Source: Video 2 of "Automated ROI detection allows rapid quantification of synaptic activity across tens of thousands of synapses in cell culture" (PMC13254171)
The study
The authors build an automated pipeline (Suite2p plus Python) to detect and measure spontaneous synaptic calcium transients in cultured neurons, and test it with compounds acting on synapses.

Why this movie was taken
It belongs to a test with two drugs bath-applied in sequence to the same region: PDBu (1 µM), a phorbol ester acting on presynaptic Munc13 and PKC, then APV (50 µM), an NMDA receptor antagonist, with PDBu still present. Rat corticohippocampal neurons (DIV 19) express the calcium sensor GCaMP6f (grey, brighter when calcium rises). The bath has no Mg2+ and contains TTX to block action potentials. Widefield, 40x, single panel, acquired at 20 frames per second. Labels name the condition; the first frame reads Baseline, 0.0 sec, the last 1 µM PDBu + 50 µM APV, 29.9 sec. The movie is probably joined excerpts of longer recordings, so the clock may not give time since drug addition. Scale bar probably 25 µm, as in the matching figure.

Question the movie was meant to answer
Do local calcium transients differ between the labelled conditions, and if so, how and where?

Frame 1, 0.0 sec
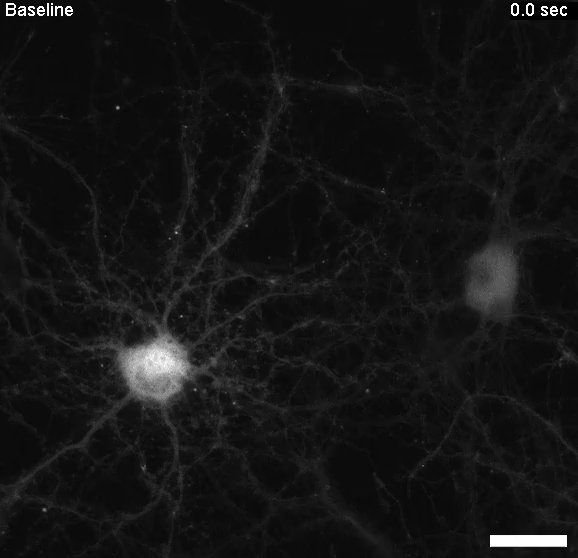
Two cultured neurons dominate this field, one with many radiating dendrites whose rough, dotted outlines probably include spines, the small protrusions that receive most excitatory synapses. Fainter neurites from other cells weave between them. With TTX blocking action potentials, presynaptic terminals should still release single glutamate vesicles at random. Because the bath lacks Mg2+, glutamate can open NMDA receptors without prior depolarization, so calcium should enter the postsynaptic site and briefly brighten GCaMP6f, often within one spine or short dendritic stretch. PDBu should raise release probability through Munc13 and PKC, making these events more frequent; APV should then remove them if NMDA receptors carry the calcium, even with release still enhanced.

At baseline the network looks quiet: dendrites glow dimly and evenly, and no branch is lit as a whole, consistent with absent spiking. The bright soma probably reflects its thickness and sensor content rather than high calcium; the rounded, darker area within it fits a nucleus that largely excludes GCaMP6f. The second soma is dimmer, perhaps through lower expression or a different focal depth. A few bright puncta lie along and between dendrites, but one frame cannot separate active synapses from steady sensor-rich spots or debris. Only their rise and decay will tell.

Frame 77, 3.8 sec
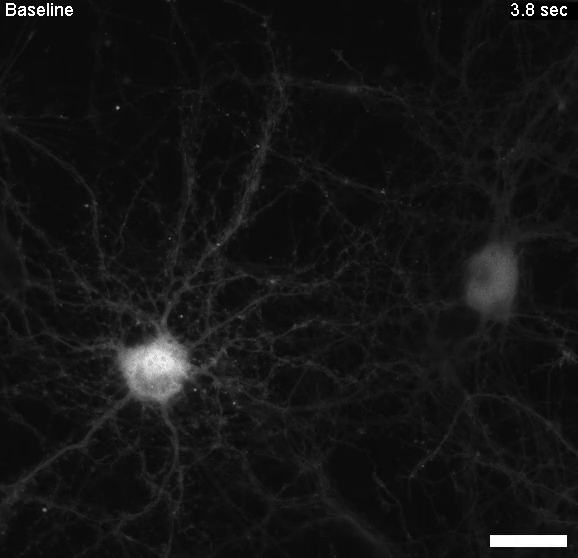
Individual synapses are already active at baseline. Counted over this interval, about 30 new local brightenings start every second across the field, so many weak sites are active at once even when only a few are bright enough to notice. The puncta on the dendrite above the bright soma at the start are gone by 0.7 s. Others then appear beside the soma, on outlying branches at 1.2 s and on a neurite near the soma at 2.6 s; only weak sites remain at 3.2 s. At 3.3 s calcium then fills a short stretch of a fine neurite beyond the bright soma, one of the strongest signals of the interval, and has nearly gone by 3.8 s. Their different places and times fit random single-vesicle release at separate synapses, with calcium probably entering through unblocked NMDA receptors; APV will test that.

Both somata and the dendritic shafts stay steady, so calcium remains compartmentalized, probably in spines or short dendritic stretches, with no sign of cell-wide spiking. Several puncta never change, including isolated ones off the main dendrites, and are probably debris or sensor aggregates. This sorts the puncta left ambiguous earlier: "quiet" holds for spiking, not for synapses.

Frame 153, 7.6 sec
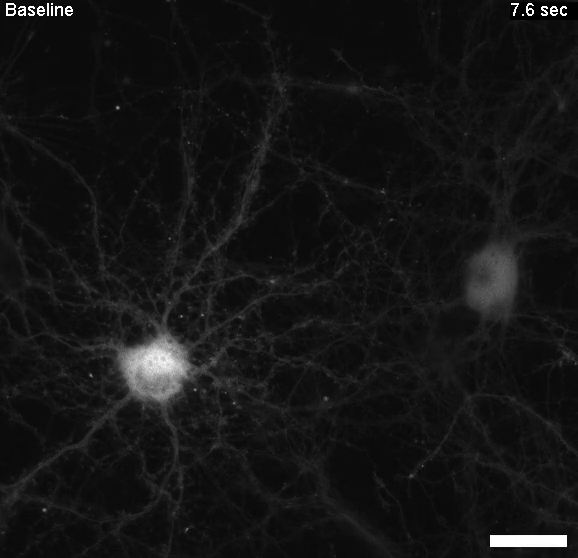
Baseline synapses keep releasing independently at scattered sites, about 34 detectable events per second across the field, and the calcium signals differ widely in size. The strongest so far lights a small site on a dendrite reaching from the bright soma toward the second neuron at 5.0 to 5.1 s, while several weaker sites glow elsewhere. It has decayed by 5.7 s, when a separate, weaker spot lights afresh about 2 µm away, probably at a neighbouring synapse. Two sites near the soma flash at 6.4 s and have nearly faded by 7.0 s, when a close pair is fading on another nearby dendrite after a peak at 6.8 s; it could be two adjacent spines or one spine and its parent shaft. At 7.6 s new weak sites lie on either side of the soma and below it.

Brightness probably varies with NMDA receptor number, spine volume and glutamate per vesicle. Even the strongest event leaves its branch dim, supporting local entry without spread to the soma. This scattered, shifting activity is the reference for PDBu.

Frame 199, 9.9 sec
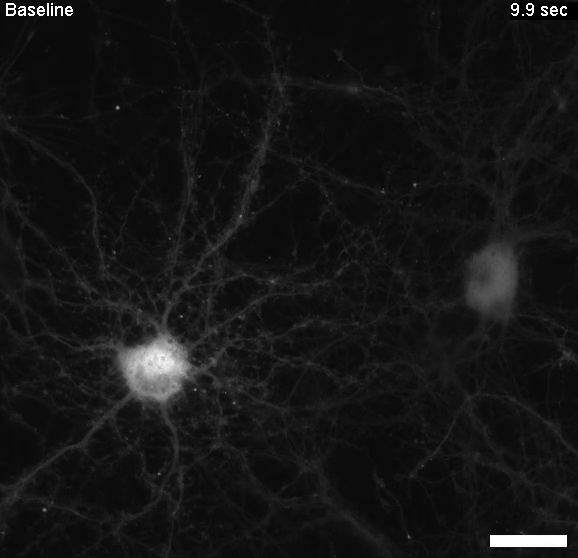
The baseline synapses keep releasing at random, and closer sampling now shows how long one calcium signal lasts: typically about 0.35 s at half height. The sites lit at 7.6 s beside the soma and on outlying branches have faded by 8.0 s, and only weak sites remain at 8.3 s. Scattered sites then light at 8.8 s. One synapse on the thick dendrite rising from the bright soma fires twice: it lights at 9.0 s, has faded to half by 9.3 s, brightens again more strongly from 9.35 s at the same spot, and is nearly gone by 9.9 s, when another site lights on the same dendrite closer to the soma. A strong site below the soma, lit from 9.4 to 9.8 s, is weaker by 9.9 s.

This lifetime of a few hundred milliseconds fits slow NMDA receptor currents followed by calcium clearance and GCaMP6f unbinding, though the sensor alone could account for part of it. The second, larger rise at one spot shows that release at a single synapse can recur within 0.4 s, with a variable calcium load. The two sites on the thick dendrite are separated by unlit shaft, so they are probably independent synapses rather than a spreading wave. The event rate falls only slightly late in baseline, so it is a usable reference for PDBu.

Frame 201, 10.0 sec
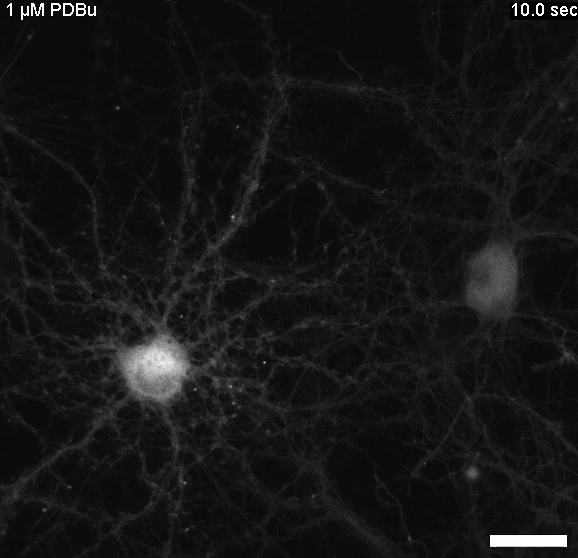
The movie now jumps to the same two neurons in PDBu, so the differences from baseline built up over an unknown drug exposure, not within one frame. PDBu should already be acting on presynaptic terminals, where its binding to Munc13 and activation of PKC make vesicles easier to fuse. Several sites are bright that were not in the last baseline view. A close pair beside the thick rising dendrite and others below the bright soma are candidate synaptic calcium entries. Two spots among fine branches near that soma are sharp and compact, and could equally be steady structures brought into focus. One frame cannot show which sites are transient or whether events are more frequent.

Both somata and main dendrites remain in place without a cell-wide calcium rise, so PDBu has not visibly caused spiking or gross damage. The bright soma is about 5% dimmer and its dark specks have blurred while fine neurites around it stand out, probably a focus shift toward the neurites that changes which synapses are detectable. A new round body near the distant neurites could be debris or a swollen process.

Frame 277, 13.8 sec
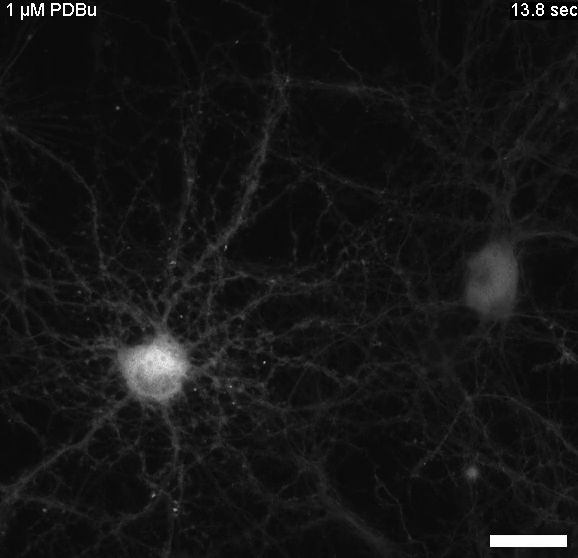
Under PDBu, synapses keep producing brief calcium entries at changing places, and far more of them than at baseline: about 60 detectable events start per second across the field, against about 31 before the drug. The pair beside the thick rising dendrite has faded by 10.7 s, confirming a transient, whereas the two spots near the bright soma stay lit throughout and are not synaptic events. Bright sites are few at 11.9 s, yet weaker ones are still about twice as numerous as at a typical baseline moment. At 13.2 s, sites light on the thick dendrite, on a side branch, between the two neurons and along a fine neurite near the unchanging round body; most have dimmed by 13.8 s, as others appear on ascending dendrites and below the soma.

This fits more frequent vesicle release through Munc13 and PKC. In brainstem synapses, 1 µM PDBu raised the frequency of miniature currents about 2.5-fold, an effect that largely needed Munc13-1's phorbol-binding domain (PMC12904202). At 12.6 s, calcium fills a dendritic stretch about 3 µm long, perhaps from a shaft synapse or neighbouring spines. Both somata stay steady, so even grouped events look local, without cell-wide spiking.

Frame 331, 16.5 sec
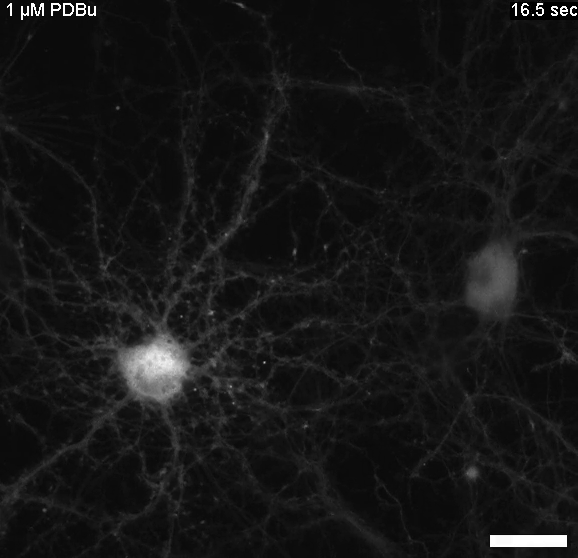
Synapses in PDBu keep releasing at scattered places, including on fine neurites and near the second neuron, so activity is not confined to the bright cell. The rate holds at about 64 events per second, twice baseline. A site lights below the second soma by 14.5 s and is dim by 15.2 s. At 15.1 s one of the brightest signals rises beside the round body, holds near its peak to about 15.7 s and is almost gone by 16.1 s, while the body itself stays close to constant. Calcium therefore probably enters a neighbouring spine or neurite, and the unusually long plateau suggests a second release before the first had cleared.

Some signals look elongated, including one on an ascending dendrite at 15.1 to 15.2 s and another far out on the thick dendrite at 16.5 s; calcium may spread briefly into the adjoining shaft, or neighbouring spines may blur together. The thick dendrite's earlier signal, strongest at 15.2 s, lay closer to the soma and has faded, so these are probably separate synapses.

Both somata, all dendrites and the diffuse background brighten together by 2 to 4% from 15.0 to 15.7 s and again from 16.3 s. The same proportion everywhere points to illumination or focus rather than calcium, so it gives no evidence of spiking.

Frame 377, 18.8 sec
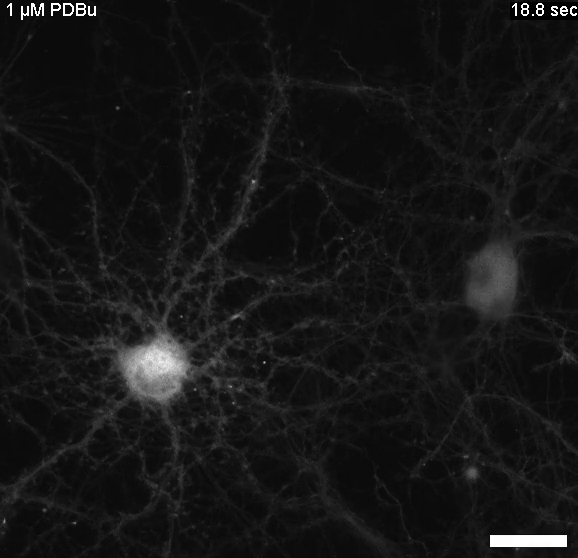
PDBu-treated synapses now produce the two strongest calcium entries so far, and they end differently. One compact site lights on a dendrite reaching from the bright soma toward the second neuron, and within about 0.1 s another signal fills a short stretch of fine neurite nearby; both peak at 16.8 to 16.9 s at similar brightness. The compact signal has almost gone by 17.2 s, but the neurite signal is still clear then and leaves a faint remnant at 17.7 s. Because they start and peak nearly together, the neurite signal truly decays more slowly. It may reflect a larger calcium load, slower clearance after spread into the shaft, or further release.

Fewer bright sites are lit by 18.4 s, yet weaker ones remain more numerous than at baseline. Over this interval about 74 events start per second, so release is frequent even though each synapse fires only briefly. At 18.7 to 18.8 s, the thick dendrite lights closer to the soma than it did at 16.5 s, at the same spot that released twice at 9.0 and 9.4 s at baseline, so one synapse can be followed across the drug change. Calcium also fills a short stretch of another dendrite.

Dark shaft surrounds these signals. Apart from the slow return of the field-wide brightening, both somata stay steady, supporting separate local inputs rather than spiking.

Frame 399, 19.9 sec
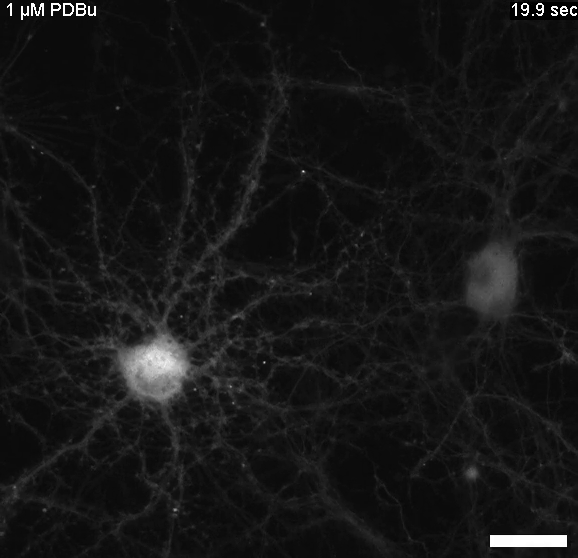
PDBu-treated synapses keep releasing right up to the end of this segment, at about 69 events per second across the field. On the thick dendrite, three sites light within 0.35 s. The one nearest the soma, lit since 18.65 s, is followed at 18.85 s by the one farthest out, and at about 18.95 s by the one between them. The outer two are nearly gone by 19.2 s, while the middle one stays weakly lit to about 19.4 s. Dark shaft separates the sites, and the farthest lights before the middle one, which argues against a calcium wave travelling outward along the dendrite. Neighbouring inputs probably released by chance close together, since across this segment nearby events coincide no more often than when their times are shuffled; a shared axon remains possible for this one group.

The signals differ in duration. A site on a fine neurite between the two neurons lights by 19.4 s, stays bright through 19.7 s and has dimmed by 19.9 s, whereas one near the base of the thick dendrite, lit at 19.7 s, has fallen below half by 19.9 s. Calcium load and local clearance probably differ between them. By 19.9 s, fresh sites mark a fine neurite beyond the thick dendrite and a dendrite below the soma. Both somata remain steady, leaving ongoing local activity for APV to test.

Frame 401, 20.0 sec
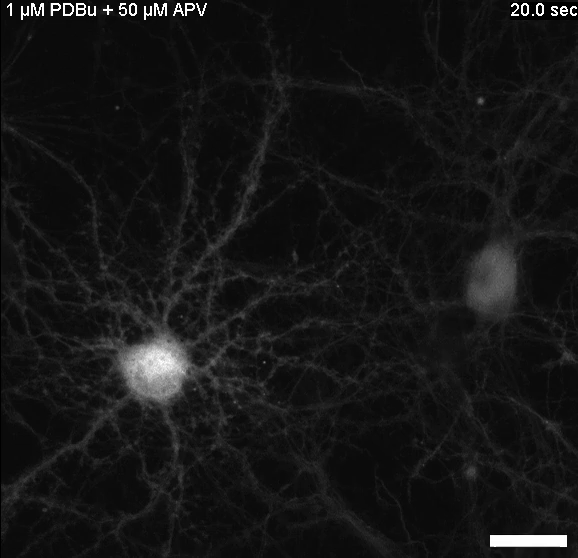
The same two neurons now appear in APV with PDBu still present, and their dendrites look almost silent. APV competes with glutamate at the GluN2 subunit, so PDBu-treated terminals should go on releasing vesicles while NMDA receptors no longer admit calcium. The sites lit at the end of PDBu, on the fine neurite beyond the thick dendrite and below the soma, are dark. This is a cut between recordings, not calcium clearing within one frame, and PDBu also had quieter moments, so the following seconds must show whether the silence lasts. A faint dot on a neurite between the neurons, absent at the end of PDBu, could be a residual event.

The two steady spots near the bright soma remain, though dimmer, as expected if they are not synaptic calcium. The bright soma is about 6% brighter than in PDBu and the dendrites are unchanged, so the spots' dimming fits a small focus change better than general bleaching. Both somata and dendrites remain intact, so cell loss does not explain the quiet. A new round spot above the second neuron is probably debris.

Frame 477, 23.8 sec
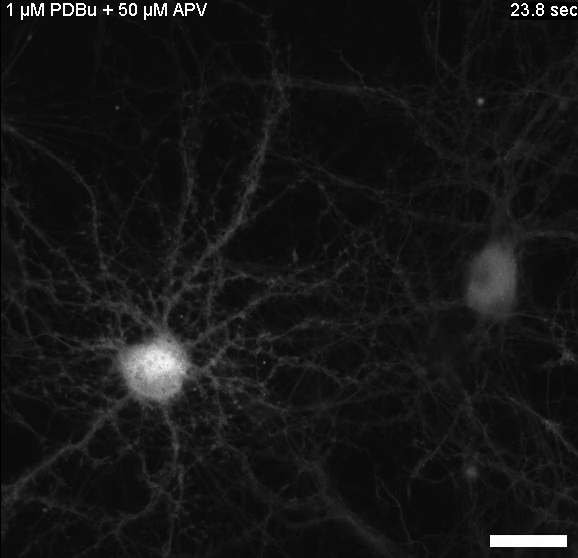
With APV present, the dendrites stay almost silent for nearly four seconds, so the quiet at the start of this segment was not just a chance lull. The faint dot between the neurons decays to its resting level by about 20.6 s, as a real calcium transient would. Two more weak transients follow, one on a neurite near the round body at 20.4 s and one on a neurite near the second soma at 21.2 s, each fading within about a second. No comparably strong one follows to the end of this interval. A handful of weak events against some 65 per second in PDBu means the block is almost, but not quite, complete.

The loss supports NMDA receptors as the main calcium route; in similar Mg2+-free cultures imaged with GCaMP6f, APV removed 94% of miniature calcium events (PMC6541874). Vesicles are probably still being released and opening AMPA receptors, but those typically pass little calcium, and one vesicle's depolarization may be too small to recruit many voltage-gated channels. GCaMP6f would miss such release, so silence here does not mean terminals stopped. The residual events could be NMDA receptors that escape a competitive antagonist, or another calcium source.

Fine neurites and the soma's dark specks are well resolved, making defocus an unlikely sole cause; rundown remains possible without washout. The steady spots near the bright soma persist, confirming they are not NMDA receptor-driven signals.

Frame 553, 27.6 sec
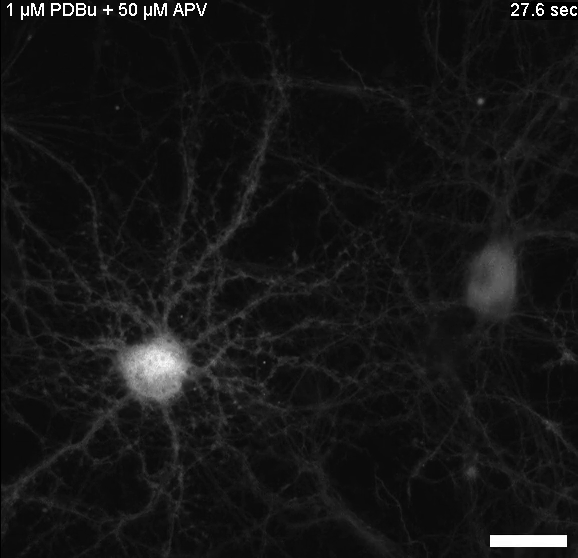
The synapses stay silent in APV: over these further four seconds no site on either neuron's dendrites or on the fine neurites clearly lights and fades, and both somata hold steady. Views about 0.6 s apart could miss single brief events, but the same spacing caught several sites at once in most PDBu views, so a similar rate of detectable events should have shown.

The silence covers the whole field, so other calcium sources contribute little that GCaMP6f can detect here. Calcium-permeable AMPA receptors, voltage-gated channels and metabotropic glutamate receptors acting through internal stores should all survive APV. Stores could still have amplified the earlier signals, but probably only once NMDA receptor calcium had triggered them. PDBu also activates PKC in the postsynaptic cell, yet that evidently does not produce visible calcium transients by itself. The movie cannot show whether release remains enhanced; recording AMPA receptor miniature currents would.

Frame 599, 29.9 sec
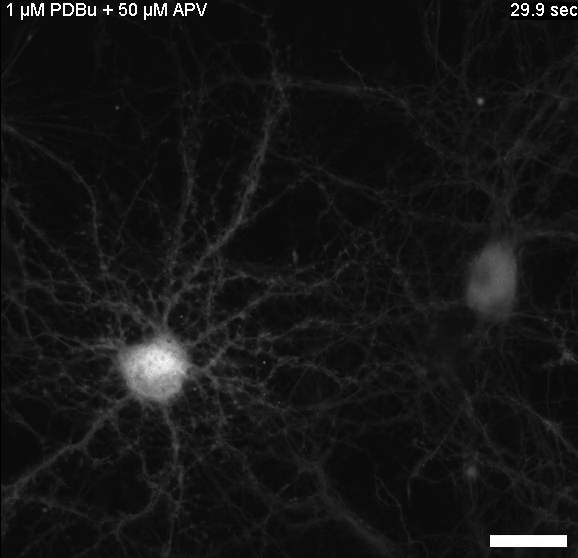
The synapses remain silent in APV to the end of the movie: no dendritic site or fine neurite clearly lights and fades, and both somata stay steady. Only weak flashes of about 0.1 s appear, at 27.7 and 29.0 s, too brief to be confident of a synaptic origin. The somata's inner outlines sharpen slightly, probably from a small focus change, but the fine neurites stay resolved and still show no sustained transients.

Across the three conditions, detectable local transients start about 31 times per second at baseline, about 65 in PDBu and fewer than one in APV. The PDBu rise involves twice as many active sites, while typical signal height and duration hardly change (median 0.35 and 0.30 s). That is what more frequent release should produce, rather than a larger calcium entry per event. Focus differs between segments, but softening the sharper PDBu images to the baseline level still leaves about 1.8 times the baseline count. NMDA receptors are therefore probably required for nearly all the calcium detected here, while PDBu probably raises how often terminals release glutamate. This is one field, and washout would test whether the silence is reversible.

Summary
In this culture, TTX blocks spiking, but terminals still release glutamate vesicles at random. Without Mg2+, that glutamate can open postsynaptic NMDA receptors, and the entering calcium briefly brightens GCaMP6f. At baseline (0.0 to 9.9 s), scattered synapses start about 31 detectable events per second across the field, varied in brightness and typically about 0.35 s long; one synapse on the thick dendrite fires twice within 0.4 s (9.0 and 9.4 s). In PDBu (10.0 to 19.9 s), transients remain local but start about 65 times per second at about twice as many sites, with the two strongest entries at 16.8 to 16.9 s. This fits Munc13 and PKC promoting release. In APV with PDBu still present (20.0 to 29.9 s), three weak transients occur in the first 1.3 s and almost nothing after, while somata and fine neurites stay intact. Release probably continues unseen. Neither soma shows a calcium response of its own: the 2 to 4% brightenings at 15.0 to 15.7 s and from 16.3 s are shared by the whole field and are probably optical. Calcium remains confined to spines or short dendritic stretches, without sign of cell-wide spiking.

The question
Answered for this field. The transients differ between conditions mainly in number: about 31 per second at baseline, 65 in PDBu and 0.5 in APV. PDBu roughly doubles both the event rate and the number of active sites, without larger or longer signals, as expected if terminals release more often. Focus differs between segments, but matching sharpness still leaves about a 1.8-fold rise. In brainstem synapses, 1 µM PDBu raised miniature current frequency about 2.5-fold, largely through Munc13-1 (PMC12904202). The APV loss exceeds 95%, across the whole field, and matches the 94% loss reported in similar cultures (PMC6541874), so most detected calcium probably needs NMDA receptors. Rundown is not excluded without washout. Location does not obviously change: events stay local and dispersed, on both large dendrites and fine neurites. One culture field of about 10 s per condition cannot give per-synapse rates or variability between cells.

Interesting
First, calcium sometimes fills a short stretch rather than one compact site, at baseline (3.4 s) as well as in PDBu (12.6, 16.9, 18.8 s), so the drug is not needed for it. At 16.8 s a compact and a stretched signal start almost together and reach similar height, yet the stretched one lasts longer. This could mean shaft synapses, spread from a spine, or blurred neighbouring spines. I am confident of the shape and the slower decay, not the cause. Two-photon imaging with a structural dye, plus glutamate uncaging on single spines, would separate these.

Second, three sites on the thick dendrite light within 0.35 s (18.65, 18.85 and 18.95 s), with dark shaft between them. The farthest lights before the middle one, which argues against a wave moving outward, and nearby events in this movie coincide no more often than shuffled ones, so chance is the simplest explanation. A shared axon is still possible for this group; a glutamate sensor such as iGluSnFR would test it. The site nearest the soma also fired at baseline (9.0 and 9.4 s), showing that single synapses can be followed across drugs.

Third, APV leaves almost no visible calcium, so calcium-permeable AMPA receptors, voltage-gated channels and metabotropic pathways probably contribute little alone. Confidence is moderate, limited by sensor sensitivity. Whether stores amplify the NMDA receptor signal is disputed: blocking stores together with AMPA receptors and L-type channels did not change event size in Mg2+-free cultures (PMC6541874), whereas dantrolene and ryanodine reduced event frequency in physiological Mg2+ (PMC4534843). Ryanodine or thapsigargin here, without APV, would settle it for this preparation, while AMPA miniature currents would verify continuing release.

